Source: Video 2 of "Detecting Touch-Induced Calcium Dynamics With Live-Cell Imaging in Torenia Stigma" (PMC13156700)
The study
The authors describe how to touch the stigma of the flowering plant Torenia fournieri in a controlled way and image cytosolic calcium in the living tissue, either over an entire stigma lobe or in a single papilla cell. The stigma has two lobes.

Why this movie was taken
It is the whole-lobe example, a front view. The plant is transgenic and expresses the calcium sensor GCaMP6f-NES from a UBIQUITIN 10 promoter (green, brighter when cytosolic calcium rises). The style with its stigma was pinched off the flower, laid on double-sided tape and kept wet, with the inner surface of the upper lobe facing up and the stigma extending beyond the platform edge. During recording, a tungsten needle briefly touches the inner surface of the lobe (contact stated as no more than 500 ms) and is withdrawn; the time of touch is not labelled. Single panel, fluorescence stereomicroscope, 488 nm excitation, stated 20x magnification and 80 ms exposure. The printed clock runs from 0 to about 34 s; the unit of its last field is not stated. No scale bar.

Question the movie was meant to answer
Does green calcium signal or stigma position change after a touch, and if so where, when and for how long?

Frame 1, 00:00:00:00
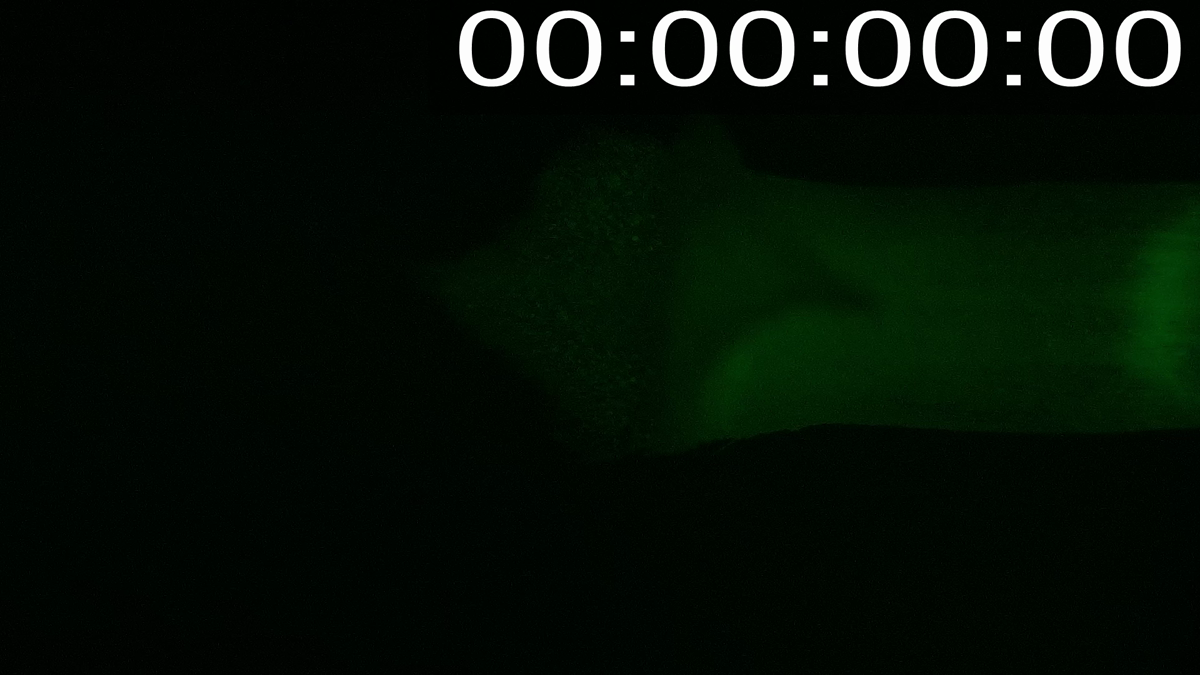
The stigma of Torenia is a touch-sensitive organ at rest here. It has two lobes, each lined on its inner face with papilla cells that catch pollen, and a style beneath that carries pollen tubes toward the ovary. In Torenia and related flowers, touching the inner face makes the lobes fold shut, probably through rapid water loss and turgor change in cells on one side of the lobe. Closure may help retain pollen or limit self-pollination. In plant cells generally, mechanical stress can open calcium channels, so a cytosolic calcium rise is a plausible link between contact and movement. GCaMP6f-NES, kept out of the nucleus, reports that rise as brightness, and the needle will test where it begins, how far it spreads and whether the lobe moves.

For now the exposed lobe is dim, with only faint speckles across its face, probably individual papillae, and no bright focus or wave, which fits low resting calcium. The lobe is spread open and no needle is evident. The style and the rounded tissue at the lobe base are somewhat brighter, most strongly at the style's far end. Thicker tissue or more sensor could explain this, as could lingering calcium from excision near a cut; one frame cannot separate these.

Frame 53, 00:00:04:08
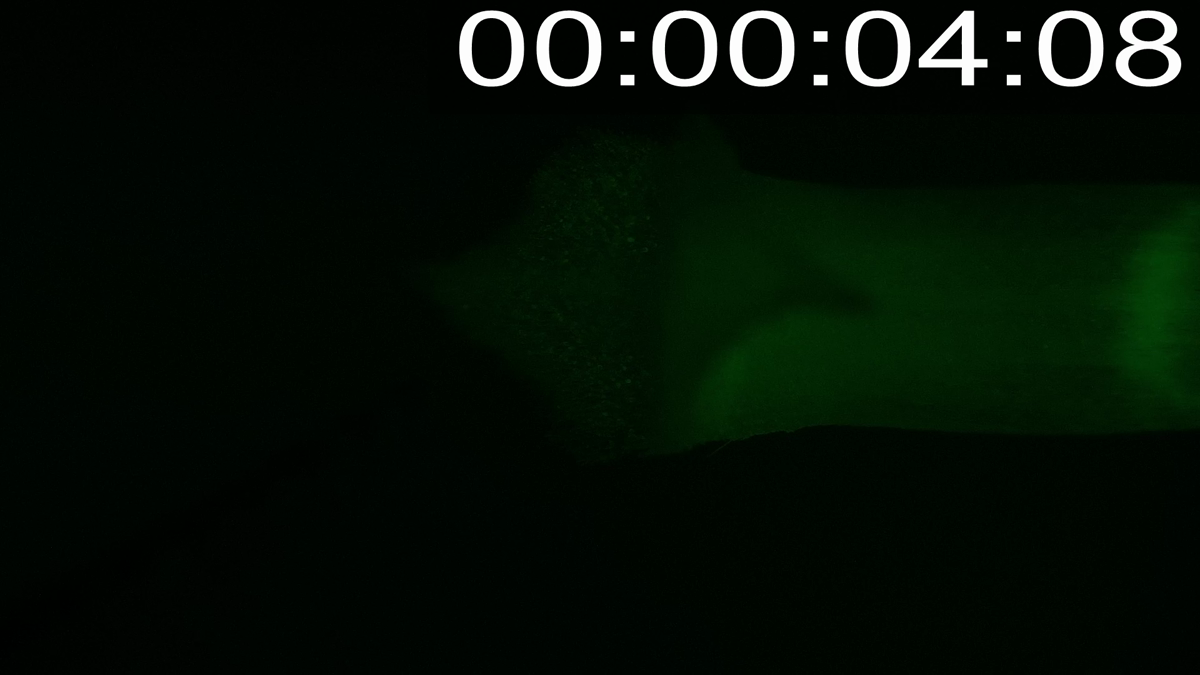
The stigma stays at rest for these first four seconds or so, with no calcium transient and no closing movement. The lobe remains spread, its face still dim. The papilla speckles look slightly crisper at the end, but they faded and returned earlier in the interval, so this is no more than flicker and cannot be read as cells starting to signal. No needle contact is evident either, so this works as a pre-stimulus baseline.

The quiet is informative: papilla cells are probably holding cytosolic calcium low by pumping it into the vacuole, ER and cell wall, and illumination or mounting is not setting off visible waves over this period. The style's far end stays steadily brighter, without spreading toward the lobe. That argues against an advancing wound signal from the cut, and fits thicker or more sensor-rich tissue, although a slowly decaying excision response could look steady over so few seconds.

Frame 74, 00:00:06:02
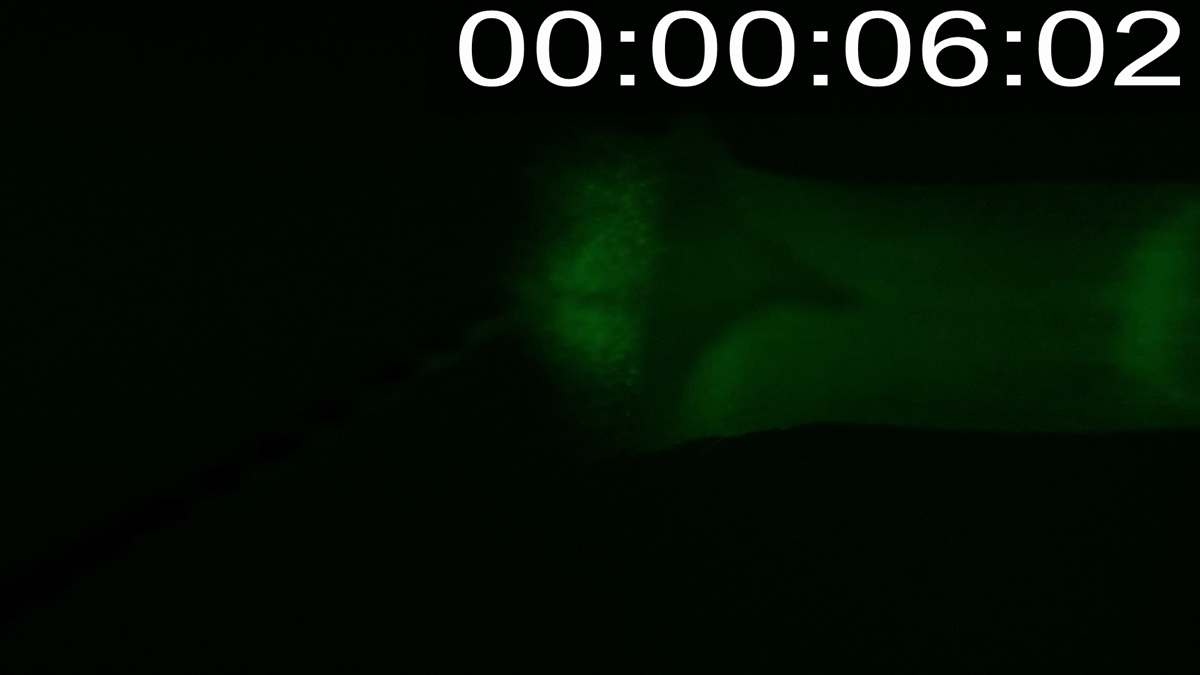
The papilla-lined face of the lobe now mounts a rapid cytosolic calcium rise, the first response to touch. The needle approaches as a dark shaft by 4:16, yet the lobe stays dim while it hovers. At about 5:18 to 5:20 the needle overlaps the distal margin, the tissue shifts and the tip looks distorted, probably marking contact. GCaMP6f first brightens in the central face at 6:00, about a quarter second later since the clock's last field counts 24ths, and across much more of it at 6:02.

The rise is strongest centrally, near the needle, and reaches the margin on the far side only weakly, while the margin on the needle's side is still at its resting level. The style barely changes. Stretch-activated channels probably admit calcium, perhaps amplified by internal stores. This order suggests a response that starts near the contact and extends outward, though cells nearer the needle may also simply be deformed more. Tilt and defocus may alter brightness, but probably do not explain so strong a local gain. The tip appears foreshortened with the needle still there, so this may be passive bending rather than closure.

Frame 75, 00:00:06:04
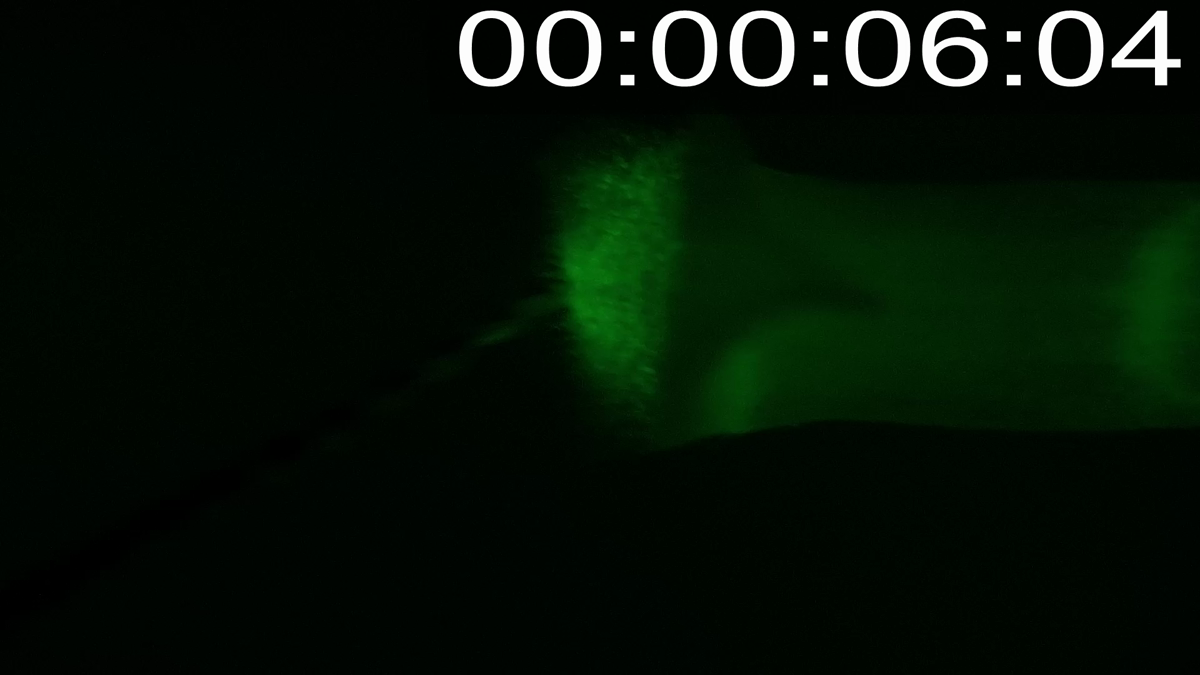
The papilla-lined face is still raising its cytosolic calcium, and the response now takes in more of the lobe and probably its base. Within two counts of the clock, under a tenth of a second, GCaMP6f brightens strongly in the central and distal face beside the needle, and the margin on the needle's side begins to rise, two frames after the centre did. The order from centre to margin fits a signal spreading from the contact within about a fifth of a second, although graded deformation, strongest under the needle, could produce the same order. Calcium is probably still entering faster than pumps can remove it.

The basal tissue on the needle's side also brightens, by roughly a third. The tissue is moving, so displacement may contribute, but the style beside it hardly changes.

Individual papillae now stand out as fine streaks and project from the distal edge, so tilt and sharper focus probably add some brightness. The lobe and its basal tissue shift toward the style while the needle tip advances by a similar amount, which fits a passive push better than active closure.

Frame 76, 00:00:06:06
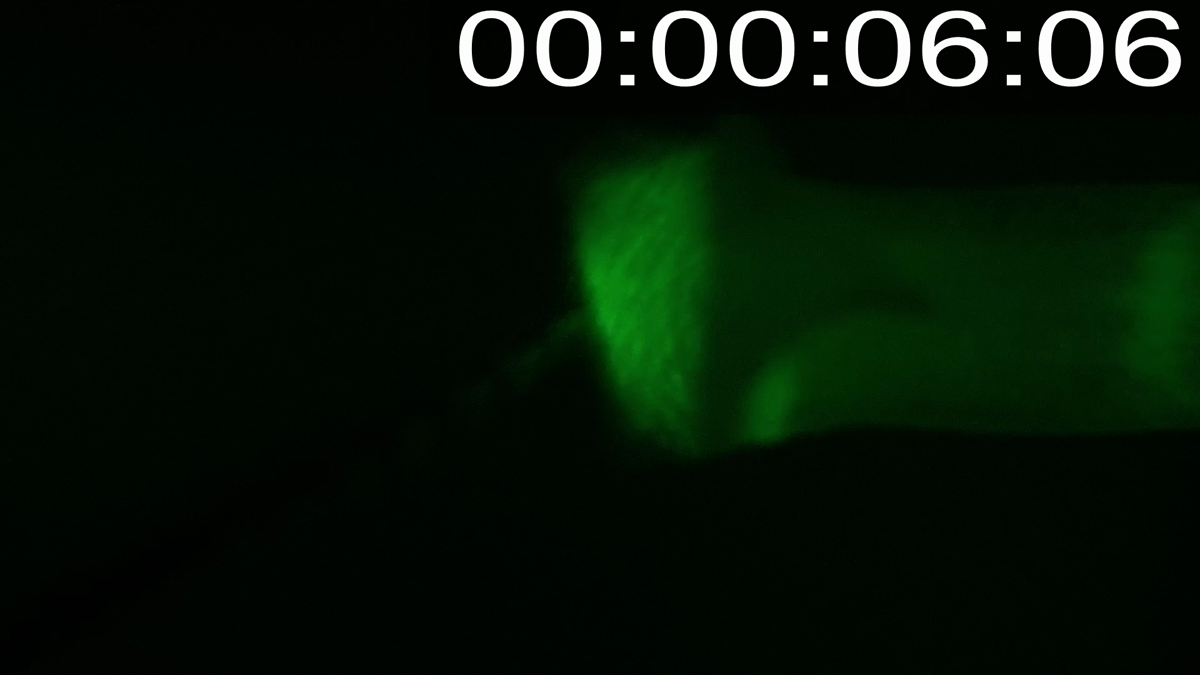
The papilla-lined face is still gaining cytosolic calcium, and the tissue at the lobe base on the needle's side has joined it. GCaMP6f stays strongest along the central distal margin beside the needle, but the weaker lateral regions have caught up considerably, the one nearer the needle shaft most clearly. This happens within two clock counts, about one exposure.

The basal tissue on the needle's side now stands out as a distinct patch at nearly twice its resting brightness. The neighbouring style, displaced by the same push, gains far less, so this is probably a real calcium rise, beginning only one or two frames after the face responded. Compression of the base as the lobe is bent back could open channels there directly; a very fast relay from the face is the alternative.

Individual papillae have blurred into oblique streaks, through defocus, motion or bending, yet the face is brighter. That weakens the earlier suggestion that sharper focus explains part of the gain and favours a real calcium rise. The lobe and its base have moved further toward the style with the needle still at the distal margin, so the tissue is probably still being pushed, and active closure is not yet shown.

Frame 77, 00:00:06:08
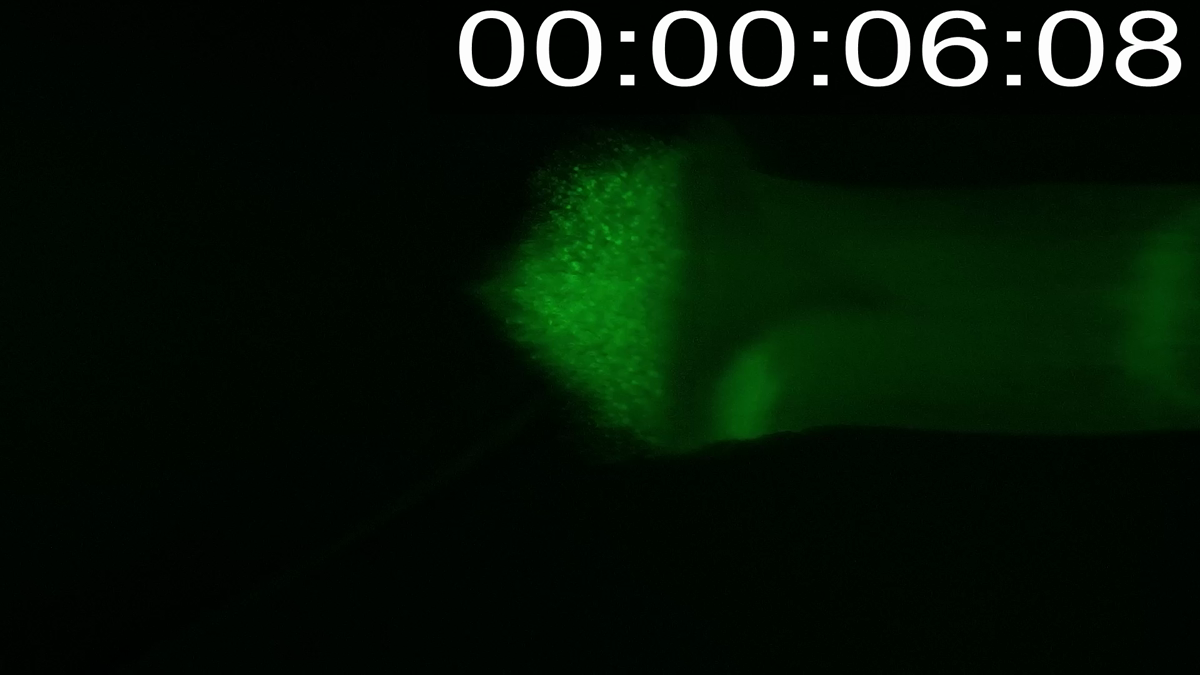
The lobe springs back as the needle lets go, while its papilla cells and one side of its base keep their cytosolic calcium high. The needle shaft has left the distal margin, leaving at most a faint trace beside the lobe. Within two clock counts the foreshortened face extends again to a pointed tip, and the lobe and basal tissue move away from the style. So quick a return on release is probably elastic recoil, which supports the earlier reading of a passive push; active closure is still not shown.

GCaMP6f remains bright across the whole face, so the signal outlasts visible contact, although slow sensor decay could by itself bridge so short a gap. Papillae now resolve as separate bright points, especially in the lateral region away from the needle, showing that cells well beyond the contact site are signalling. Their crispness comes from regained focus, so it cannot be read as a further calcium rise.

The basal patch on the needle's side holds at nearly twice its resting brightness although the push is over and the tissue has largely returned. Displacement is therefore a poor explanation, and the base has joined the fast response. The opposite shoulder and most of the style remain dim.

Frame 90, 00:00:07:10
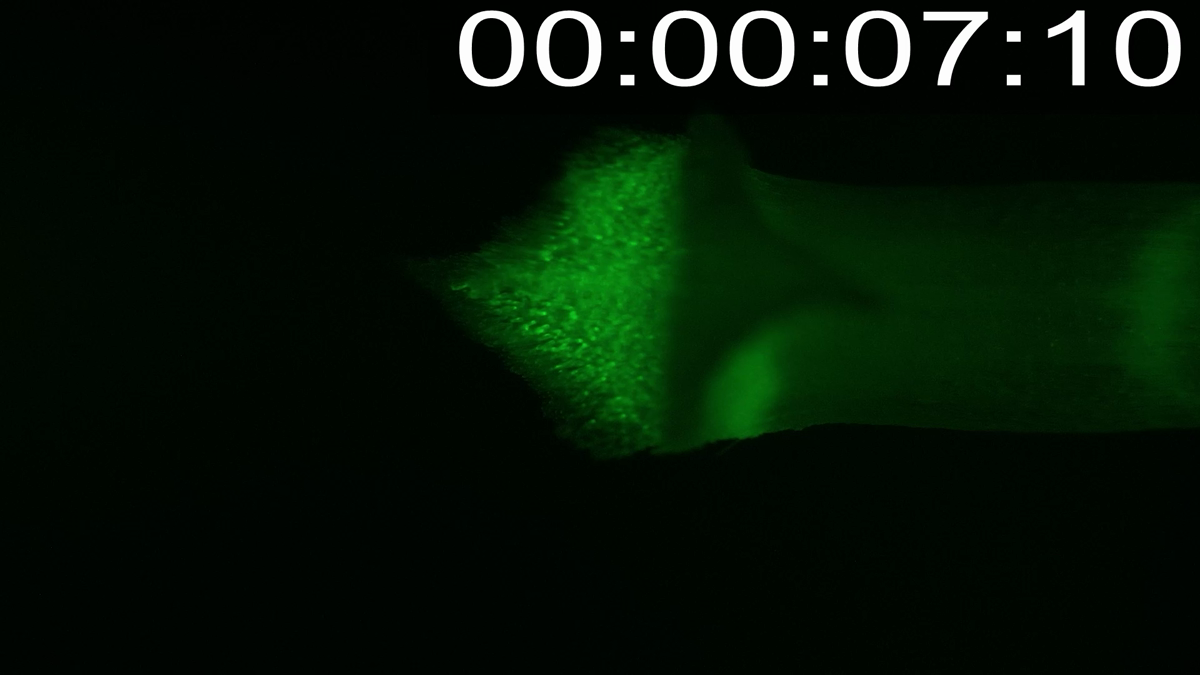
The papilla-lined face keeps its cytosolic calcium high for about a second after the needle has gone. GCaMP6f even brightens a little further from the lobe base toward the tip and out to both lateral margins, though refocusing and a changed viewing angle contribute. Continued calcium entry or store release is probable, but the sensor may stretch the response: in stimulated human cells GCaMP6f fell with a half-time of about nine seconds where faster variants fell in about two [PMC5138832].

The basal patch on the needle's side also keeps gaining slowly, and the opposite shoulder starts to brighten, faintly. The base thus has a fast phase during the push and a slow one after it. Most of the style stays dim.

The lobe meanwhile keeps lengthening in projection. Its tip regains its resting position by about 6:22 and goes on slightly beyond it by 7:10, while the flank away from the needle begins to draw inward. Recoil was therefore not finished at release, and recoil alone would be expected to end at the resting shape. Slow viscoelastic settling could explain the rest, but early turgor-driven bending or curling could too; closure itself is not yet shown.

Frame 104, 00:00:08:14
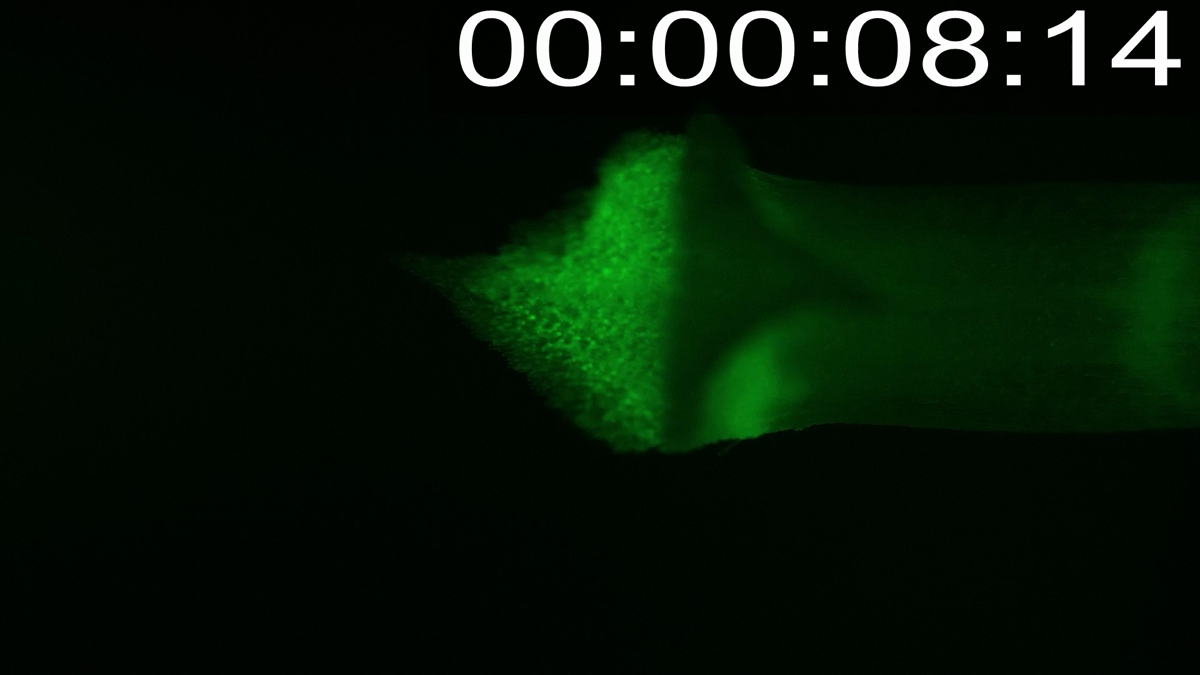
The lobe is now changing shape well after the needle has gone, probably through active movement. Its lateral flanks draw inward, most clearly on the side away from the needle, where the margin between tip and shoulder becomes concave, while the tip advances only slightly and the papilla-lined surface between slides a little toward the style. This gradual reshaping, a second or two after release, fits lateral curling or folding driven by uneven turgor loss better than simple recoil. Slow viscoelastic recovery is now less convincing but not excluded, and the lobe has not closed.

The papilla-lined face keeps its cytosolic calcium high, with no decay, so movement proceeds while calcium is raised. That order is compatible with calcium helping to trigger water loss, but does not prove it; in Mimosa, calcium rises in the leaf-moving pulvinus before the leaflet moves, and blocking calcium channels stops both [PMC9663552]. Papillae turn from streaks into finer points, probably because their angle to the view is changing.

At the base, the patch on the needle's side goes on brightening, and from about 7:22 its edge pushes out toward the style as a small tongue. The opposite shoulder brightens too. With the base nearly still, spreading calcium explains this better than tilting.

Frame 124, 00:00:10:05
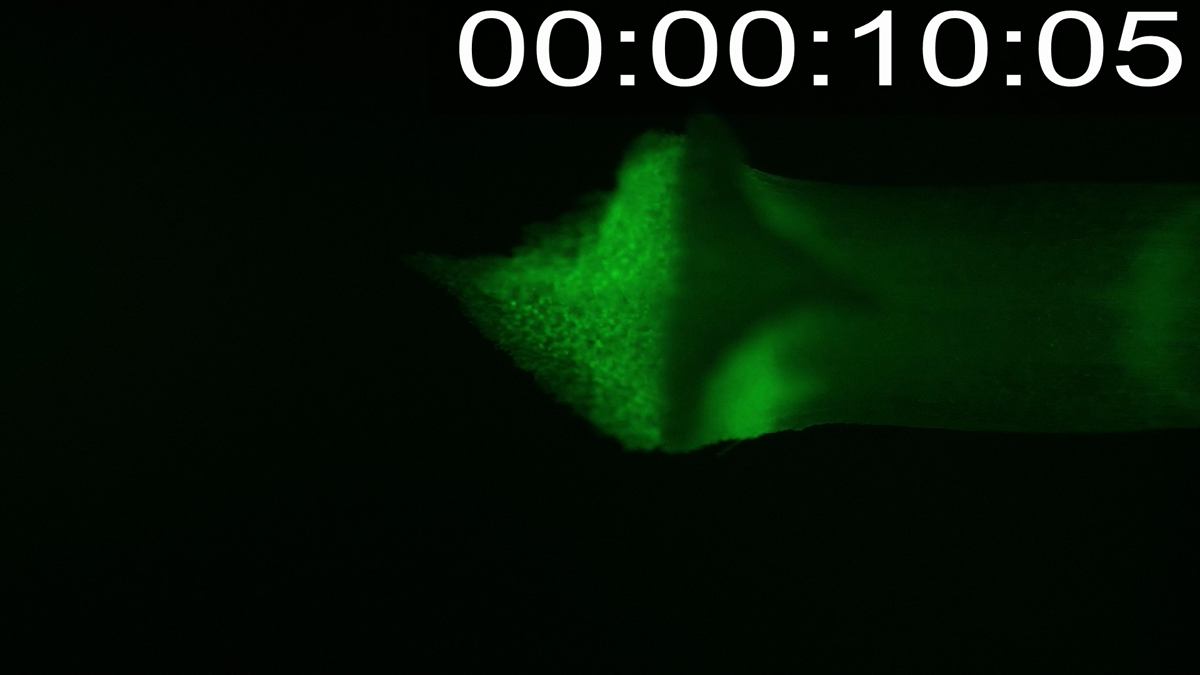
The calcium response at the lobe base is now spreading slowly toward the style. The patch on the needle's side, raised since the push itself, gains further in GCaMP6f and its tongue lengthens, while the opposite shoulder climbs to about twice its resting level and extends as well. The outlines there hardly move, so tilting is a poor explanation, and although light scattered from the bright lobe could add a diffuse glow, it would not give an edge that advances. The fast first phase at the base fits deformation by the push; this outward phase, over seconds, suggests a relay from cell to cell or a slowly spreading stress. Most of the style stays dim.

The papilla face keeps its cytosolic calcium high without clear decay, roughly four seconds after onset, and the lateral part on the needle's side is still gaining. Both flanks draw in further, the far one only a little more, and its papillae blur, probably because that side is curling out of focus. The tip has stopped advancing and begins to draw back, as the papilla-lined surface moves slightly toward the style. This slow reshaping fits continuing turgor-driven bending, but the lobe remains open.

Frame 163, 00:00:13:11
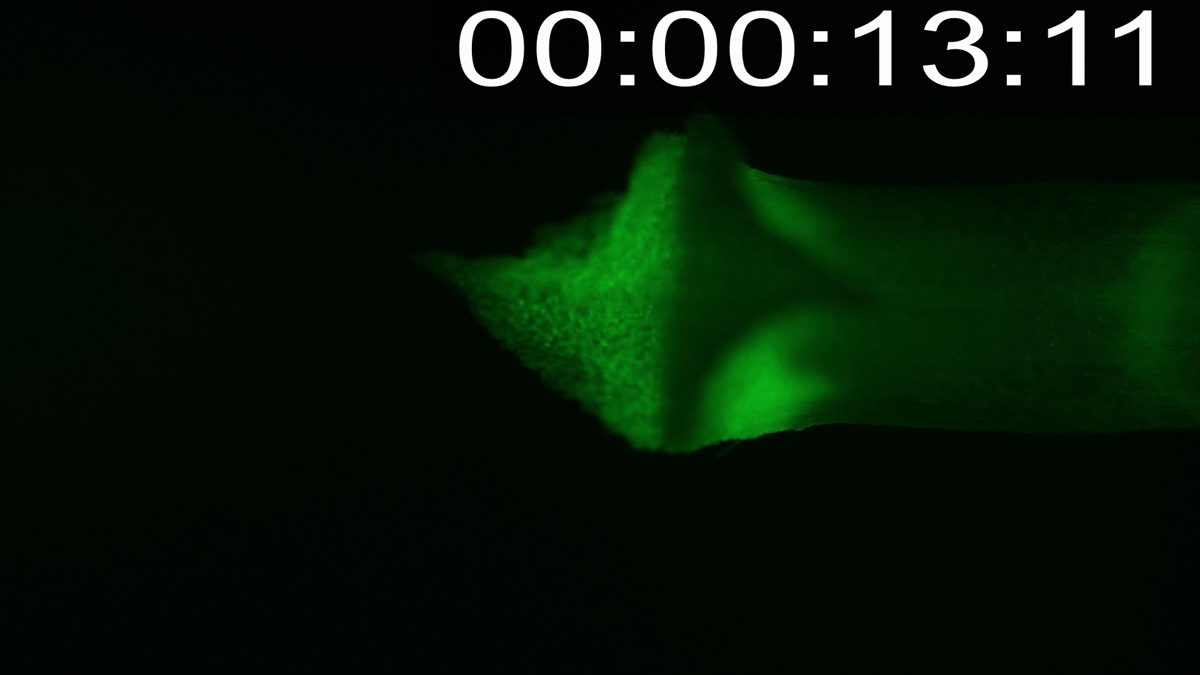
The touch response is now shifting from the papilla face to the tissue at the lobe base. GCaMP6f dims modestly across the face, so cytosolic calcium there is probably starting to fall as pumps and exchangers outpace entry, about seven seconds after onset. Papillae also lose sharpness, and defocus may exaggerate the drop, but the face is still far above rest.

Over the same three seconds the basal tissue on one side keeps brightening and extends further toward the style, and the opposite shoulder gains too. Because the face dims meanwhile, light scattered from it is now a poor explanation; a slow cell-to-cell relay, or delayed calcium entry as these tissues bend, fits better. Most of the style and its far end stay unchanged, so the spread remains local.

The lobe tip draws back slightly toward the style, reversing its earlier advance, while the base holds still. This weakens simple elastic recovery and fits slow active bending, but the lobe remains open.

